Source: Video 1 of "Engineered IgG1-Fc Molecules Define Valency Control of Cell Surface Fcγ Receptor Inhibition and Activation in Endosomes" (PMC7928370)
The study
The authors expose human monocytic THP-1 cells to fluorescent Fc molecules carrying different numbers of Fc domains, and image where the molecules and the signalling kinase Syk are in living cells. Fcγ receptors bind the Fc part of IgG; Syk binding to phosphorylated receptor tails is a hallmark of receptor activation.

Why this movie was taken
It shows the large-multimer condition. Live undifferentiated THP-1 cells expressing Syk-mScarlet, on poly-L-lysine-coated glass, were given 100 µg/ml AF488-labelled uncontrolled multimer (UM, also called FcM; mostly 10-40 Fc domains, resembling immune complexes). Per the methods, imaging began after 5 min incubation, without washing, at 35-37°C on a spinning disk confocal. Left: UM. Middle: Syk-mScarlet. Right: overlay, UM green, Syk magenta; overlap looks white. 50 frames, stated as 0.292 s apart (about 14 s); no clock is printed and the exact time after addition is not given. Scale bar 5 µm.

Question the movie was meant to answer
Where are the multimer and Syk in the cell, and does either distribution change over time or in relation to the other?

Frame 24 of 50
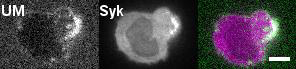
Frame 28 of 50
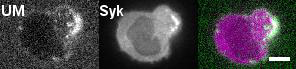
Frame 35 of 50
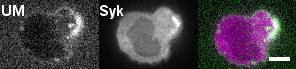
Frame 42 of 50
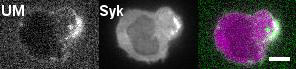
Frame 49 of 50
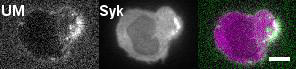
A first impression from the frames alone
Ligand pocket condenses into a compact spot in place, without moving inward and without matching Syk. Seen: UM inside the hook is diffuse and joined to the rim early, is clearer by frames 28-33, and is a compact spot by frames 36-50 while keeping its distance from the rim. Syk there is not enriched. Known: immune complexes bound to Fcγ receptors can be internalised, and Syk can dissociate when ITAMs are dephosphorylated. Inference: the movie may catch a late stage of closure of a ligand-filled fold or endosome that stays anchored to the cortex and has little Syk. If so, Syk would be lost or excluded before inward transport. Scission is not shown, and the companion PentX case noted in the summary had Syk on ligand spots, so loss would not be universal.

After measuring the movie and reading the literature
Ligand pocket behind signalling patch lacks Syk gain
In one pocket of one monocyte, antibody-like clusters held just beneath the signalling membrane patch stand apart from the patch from the first frames, become better separated over about 10 seconds without moving inward, and coincide with a small dip, not a gain, in the kinase Syk.

What is missing comes first. Everything here rests on one pocket in one cell, in the only movie that shows the large multimer (UM). No membrane label, z-stack, quencher or phospho-receptor probe exists, so whether the pocket is open, sealed or closing cannot be tested.

The cell carries a thick UM patch on a protrusion, lined inside by recruited Syk, with a UM pocket about 2 µm behind the patch. The first reader saw this pocket separate and condense. Averaged frames show it already separate, as two joined blobs, in frames 1-5. Its definition does improve: the UM valley between pocket and patch deepens from 0.23 to 0.41, mostly around frames 30-36, under either of two registrations, and beyond all 500 frame shuffles and all 49 circular shifts. It does not move inward. True shrinkage is unsafe: area falls with one registration and is flat with the other. Valley depth also follows the position of the drifting lobe, so a changed optical cut could account for it, although edge sharpness is steady.

Syk is lower at the pocket, not higher. A comparison that leaves out the bright rim gives 0.92-0.95 of the neighbouring cytoplasm in five of five blocks, below all 248 site measurements matched for distance from the rim. The dip is small, extends slightly rimward of the UM peak, and is not shared by smaller UM puncta in the same lobe (median 1.05). A similar measure finds enrichment where it is visible: PentX puncta in Video 2 have 1.26-1.40. The dip is there from the first block and does not progress, so no Syk loss was seen. Bound UM around or within a lumen that displaces cytosol is the simplest account (~0.6). Dephosphorylation is untested.

The paper partly covers it. It reports vesicles with UM and Syk, and Fig. 1B scores Syk in UM vesicles in most cells, which argues against extending this pocket to UM in general. The Fig. 1A inset appears to show this very pocket as a pale spot, easily taken as overlap; the separate channels show otherwise. Neither its sharpening nor its Syk deficit is described.

Nearest outside work is PMC4789268, where Syk falls on IgG clusters leaving the leading edge while IgG persists. Surface-connected pockets holding aggregates are also known. What is left as new is the geometry in a single cell: modest interest, and a reason to check UM vesicles channel by channel.

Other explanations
Probabilities of 1-3 concern different questions and may overlap with the best explanation.
1. Changing optical section of an unchanged fold accounts for the apparent condensation. FOR: the lobe lurches near frames 33-36; valley covaries with lobe x and y; shrinkage depends on registration. AGAINST: edge sharpness stable. ~0.4 for the time change; does not explain the Syk dip.
2. True closure or scission around frames 30-40. FOR: valley and local brightness increase. AGAINST: signal still bridges pocket and rim (valley only 0.41), no departure. ~0.15.
3. ITAM dephosphorylation and Syk release, beyond displaced volume. FOR: PentX puncta gain Syk by the same measure, this pocket does not. AGAINST: no loss over time, volume displacement suffices. ~0.15.
4. Another Syk-excluding organelle next to UM. FOR: Syk minimum slightly rimward. AGAINST: hole and UM move together, r -0.51 to -0.67. ~0.2.
5. Noise, bright-rim bias or channel misregistration. Rim bias removed by half annulus, dip persists; identical crops; probes 1-2 px left still 0.91-0.95. ~0.05.

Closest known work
PMC7928370 (opened, source): UM patches and vesicles with Syk; rFc/SIF1 vesicles without Syk. Left over: a UM pocket with a Syk dip.
PMC4789268 (opened, passages), nearest outside paper: IgG on FcγR microclusters stays constant while Syk fluctuates and falls overall as clusters leave the leading edge (117 tracks, one representative cell). Same: ligand kept, less Syk behind the edge. Differs: bilayer, TIRF, mouse macrophages, a loss over time that is not seen here. Left as new: only the geometry, an internal UM pocket next to a Syk-rich patch, in one cell.
PMC4813320, PMC3843813 (opened, passages): macrophages hold aggregates in surface-connected compartments; no Syk, other cargo, longer times.
PMC4166898 (opened, passages): review; in human monocytes Syk inhibition blocks phagocytosis but not endocytosis of small immune complexes.
PMC5057125 (not opened; search abstract): FcγRI clathrin-mediated endocytosis in THP-1.

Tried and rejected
Merged-then-separate: rejected, separate in frames 1-5. Syk loss during the movie: rejected, ratio flat. Crop mismatch: rejected; a low-frequency estimate in a check suggested unequal offsets and was superseded by the noise match. Bath fluid alone: rejected. Bright-rim bias: tested and not the cause. Lobe-position confound: tested and NOT removed. The first valley and centroid metric was replaced by pocket-tracked profiles. Nuclear area follows Syk bleaching and was not used. The frame shuffle ignores autocorrelation, so circular shifts were added (0 of 49). Searches for a published UM or immune-complex pocket lacking Syk found none.

